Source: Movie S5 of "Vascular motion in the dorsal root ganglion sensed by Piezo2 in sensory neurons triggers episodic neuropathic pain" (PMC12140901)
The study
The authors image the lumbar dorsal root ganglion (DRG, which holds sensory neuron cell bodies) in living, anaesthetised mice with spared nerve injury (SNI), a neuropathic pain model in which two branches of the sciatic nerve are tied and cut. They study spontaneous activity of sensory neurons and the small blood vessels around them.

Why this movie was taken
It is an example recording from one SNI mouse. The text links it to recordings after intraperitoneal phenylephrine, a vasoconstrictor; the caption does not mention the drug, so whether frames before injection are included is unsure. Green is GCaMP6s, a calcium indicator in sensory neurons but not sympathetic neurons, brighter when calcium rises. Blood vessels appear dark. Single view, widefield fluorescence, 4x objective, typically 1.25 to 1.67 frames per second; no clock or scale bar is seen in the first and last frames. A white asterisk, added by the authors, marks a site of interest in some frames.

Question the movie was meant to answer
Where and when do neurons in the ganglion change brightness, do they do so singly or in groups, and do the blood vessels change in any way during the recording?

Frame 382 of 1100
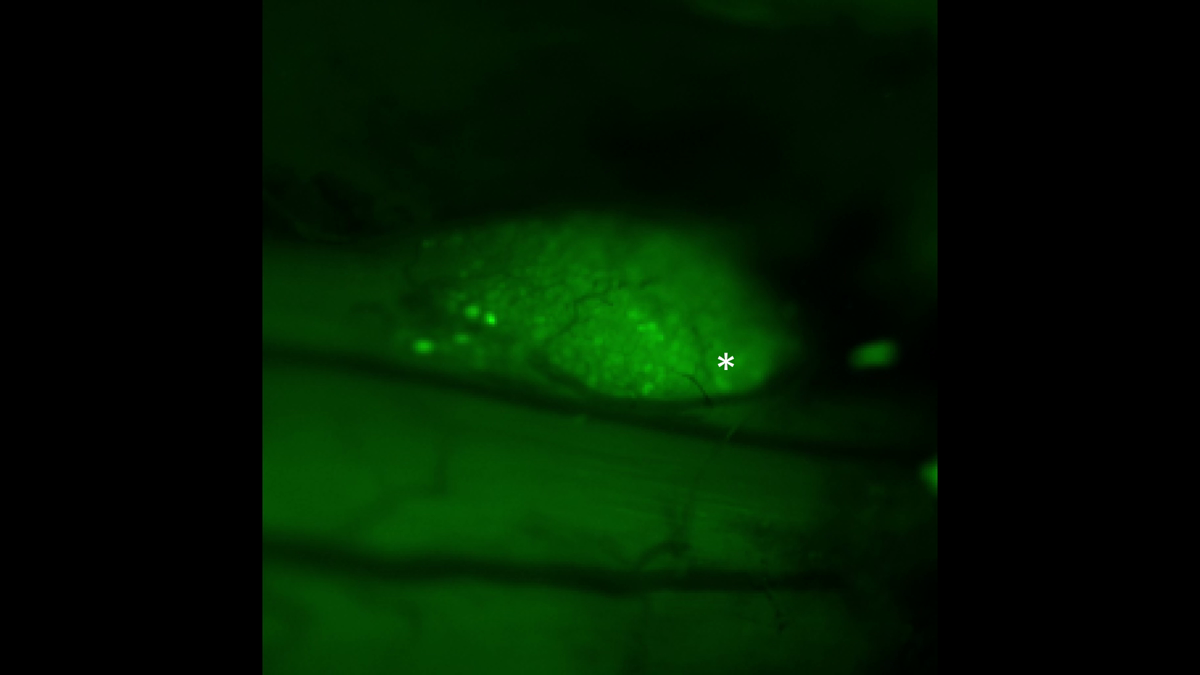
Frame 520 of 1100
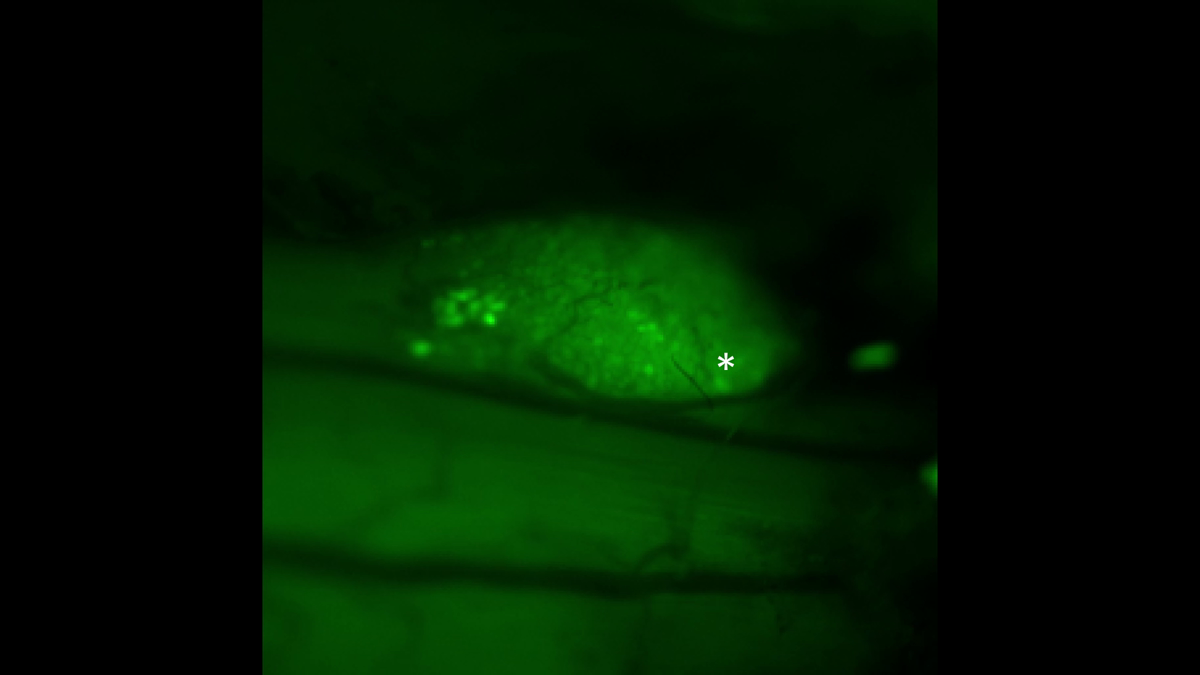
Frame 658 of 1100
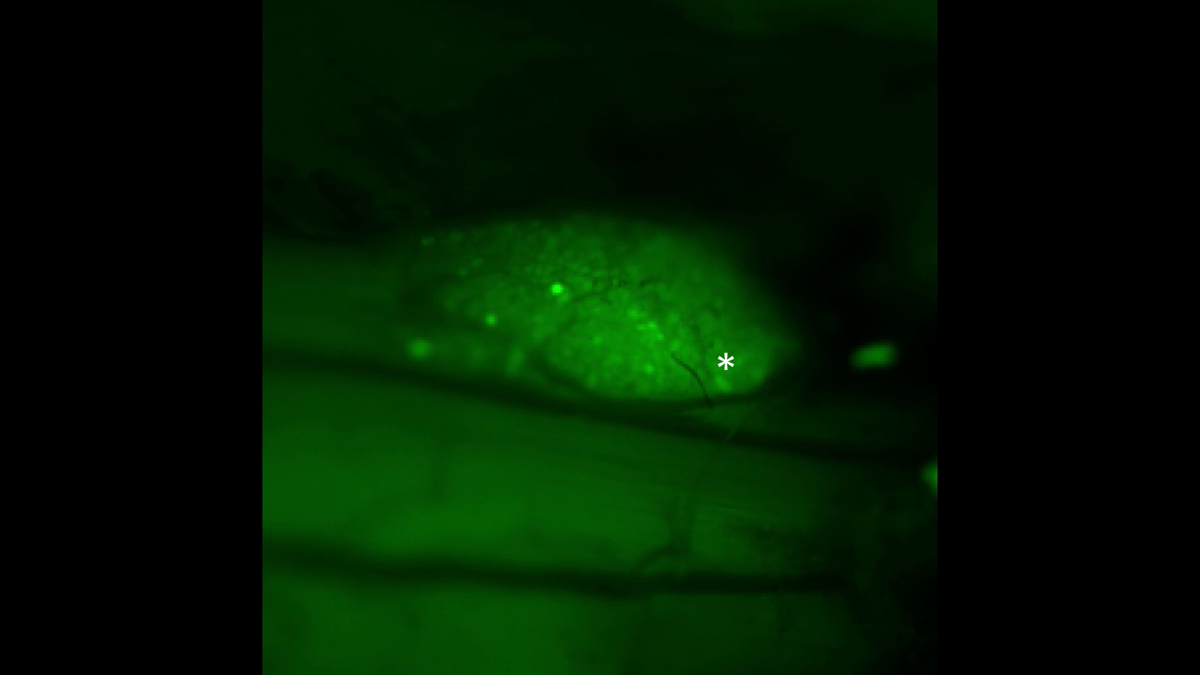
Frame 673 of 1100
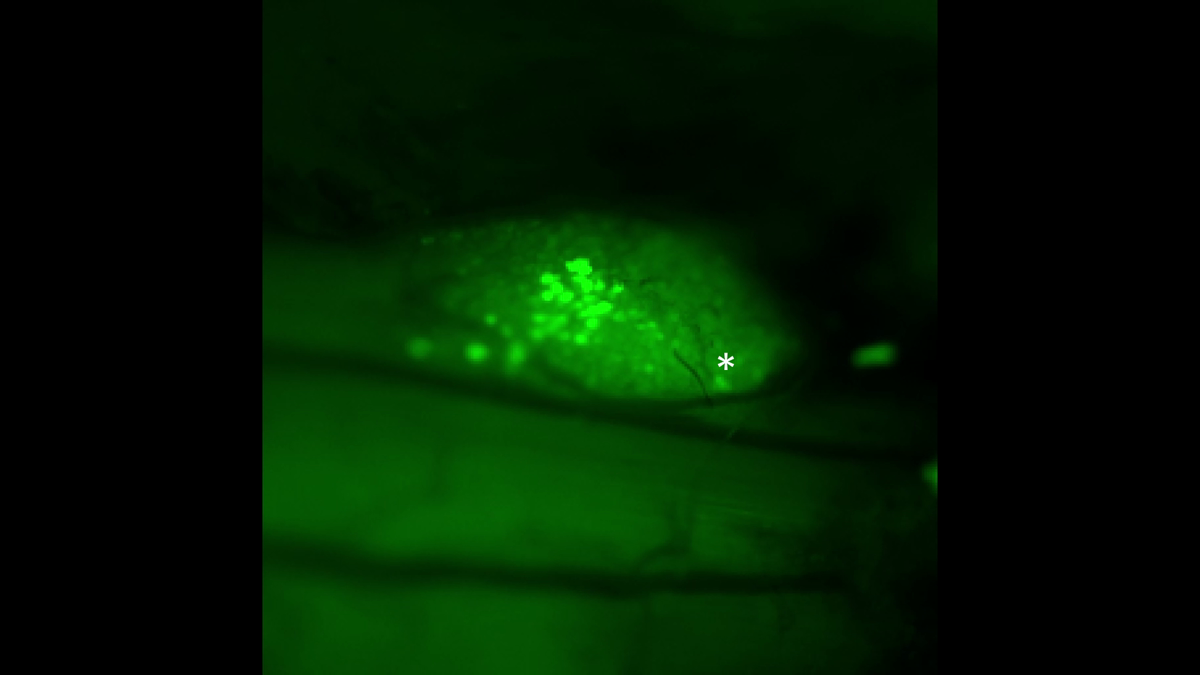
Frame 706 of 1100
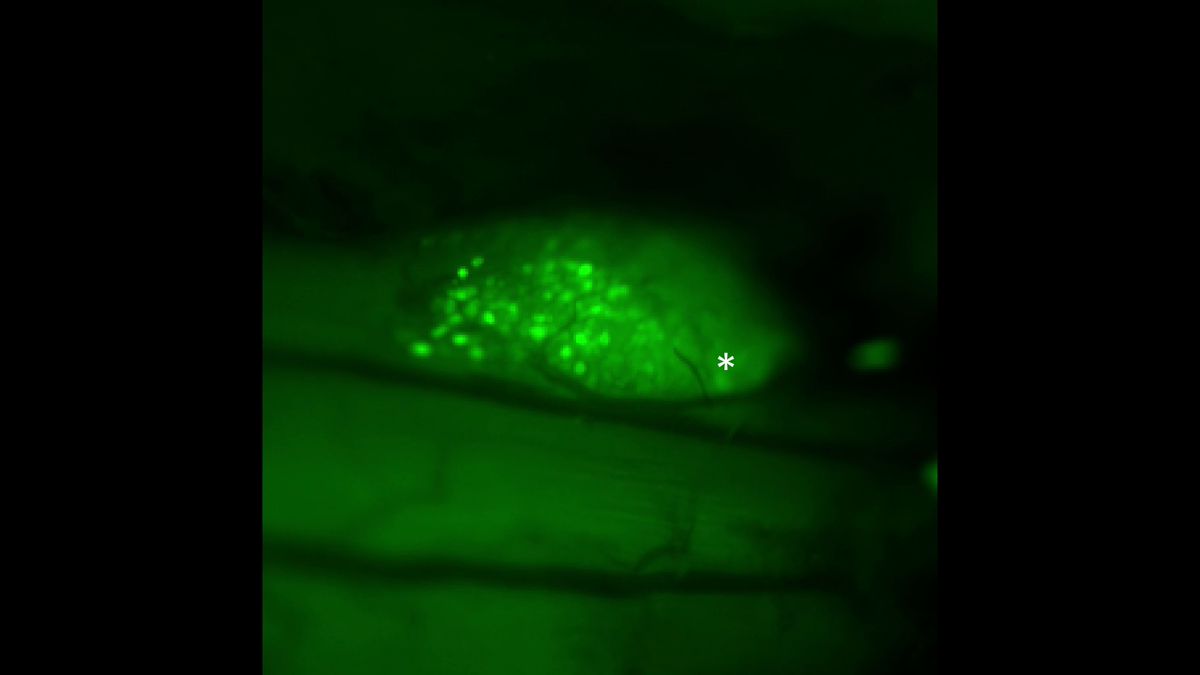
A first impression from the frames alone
The same ensemble replays, with its recruitment order apparently reversed. Seen: the bright cells at 283 and 910 form almost the same constellation, and part of it returns at 1004-1009. At 251 a soma on the edge side of the forked vessel is among the first active. In the second burst the packed group on the other side leads (about 873-881), and the edge-side soma joins later, bright by 910, when the most intense early cell has already faded. Inference: membership is stable but the entry point is not. This fits a coupled neighbourhood that can be triggered from either side better than one pacemaker cell or a one-way circuit.

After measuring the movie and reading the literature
Same neuron cluster refires; one cell changes turn
In one injured mouse sensory ganglion a small group of neurons flared up three times with largely the same cells, and one cell that was joint first in the first flare joined late in the next two, but the order was not reversed and the cause is not known.

First, what could not be tested. With three bursts in one animal there is no distribution of each cell's latency, no second movie in which order could be ranked (0 of 5), and no manipulation of coupling or vessel in this recording. The cause of the order is therefore open.

What is seen is solid but modest. A cluster at the blunt end fires at about frames 250, 873 and 995. After motion correction 20 of 24 spots active in the first burst are active in the second, against about five by chance within the same patch, and all 11 in the third belong to both. The large 660-730 event overlaps only at chance. Nine spots in the second burst are new, and one focus-disturbed control window gave nine false positives, so these counts are approximate.

The order did not reverse. In the first burst soma D, across the forked vessel, and soma E, on the packed side, start at 251, four to six frames before G, I and F. In the second, F, G and I start at 873, E at 877 and D at 891. The third repeats the second (33 pairs kept, none flipped). The first and second keep 20 pairs and flip 11, most involving D or E; rank correlation is weakly positive. Only 1 of 3 edge-side cells fits the first reader's picture: J is late in every burst.

Coupling from either side is thus possible but not shown. Radial spread fits bursts 2 and 3, not burst 1. A vascular trigger is my leading explanation because a superficial vessel crosses the packed group and loses contrast at 841-861, before burst 2, but several results go against it. The vessel's earlier path predicts the later bursts as well as its last one; it lay near G and I before burst 1, when D and E led; distance from G or I alone does as well; a jump at 495-497 had no blunt-end burst after it; and a focus change overlaps the contrast loss.

The paper already holds the larger story. Fig 2G, from this movie, marks this cluster and vessel after PE; Fig 2D plots repeated bursts in a numbered set of cells from another recording; the text counts vascular responses before 24 of 58 clusters. S4 shows weak refiring before PE (5 of 9 cells) and none above chance with the PE event, where alignment failed. What remains as new is the overlap and order comparison in this one movie, resting largely on one cell. The group's earlier cluster-firing paper could not be retrieved.

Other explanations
1. Cell-to-cell or glial coupling entered at different points (first reader's), about 25%. For: stable membership; radial spread fits bursts 2 and 3 (best-source p=0.026, 0.015). Against: no reliable radial spread in burst 1 (p=0.13) and no significant plane wave in any burst (p=0.42, 0.06, 0.05); J late every time. No test of coupling is possible in these movies.
2. Separately excitable cells with a shared chemical input (sympathetic transmitter or the injected PE), about 20%. For: the paper reports that local microsympathectomy cut baseline clusters to about 11%. Against: delivery would have to vary in space between bursts 1 and 2.
3. One cell, D, simply varying in latency around an otherwise similar order, about 10%. For: D accounts for six of 11 flipped pairs and E shifts by only two sampled frames. Against: E leads F, G and I by 4-6 frames in burst 1 and follows them by 4 in burst 2. Three bursts cannot give a latency distribution, so this null was not run.
Artefact (focus, drift, scatter, clipping) as the cause of D's shift: under 5%. Focus steps are real and D's peak is clipped in burst 1, which can move the 50% time, but the 5-SD time and the raw frames agree.

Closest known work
PMC12140901 (opened; source, and the nearest paper I opened): same movie, same cluster, vessel motion before clusters, repeated bursts plotted in a numbered cell set. Left as new: the cell-by-cell overlap and onset order across bursts in this one movie.
Not opened, only title and abstract opening seen: PMC11017743 (spontaneous L4 DRG activity by GCaMP6s in inflammation); PMC11024818 (satellite glia in painful states); PMC6625980 (repeated DRG imaging in awake mice). None of these openings mentions recurring group order.
From memory, not retrieved: this group's earlier synchronized cluster firing paper and the coupled-activation/gap-junction DRG paper; either might show recurrence or order. A guessed id, PMC8763720, was unrelated.

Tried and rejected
Strict reversal: rejected (rho positive; 20 pairs kept, 11 flipped). Plane wave: not significant in any burst (p=0.42, 0.06, 0.05). Radial spread: not reliable in burst 1. Distance to the deep fork: not significant in any burst (rho 0.38, -0.23, -0.12). Vessel movement as the reason for the new starting cells: not supported, since its old path predicts the later bursts equally well. Sudden change at the fork: above background only before burst 2 and near 413, both with focus changes. S3 cluster recurrence: none. S4 overlap with the PE event: not above chance, alignment unreliable.

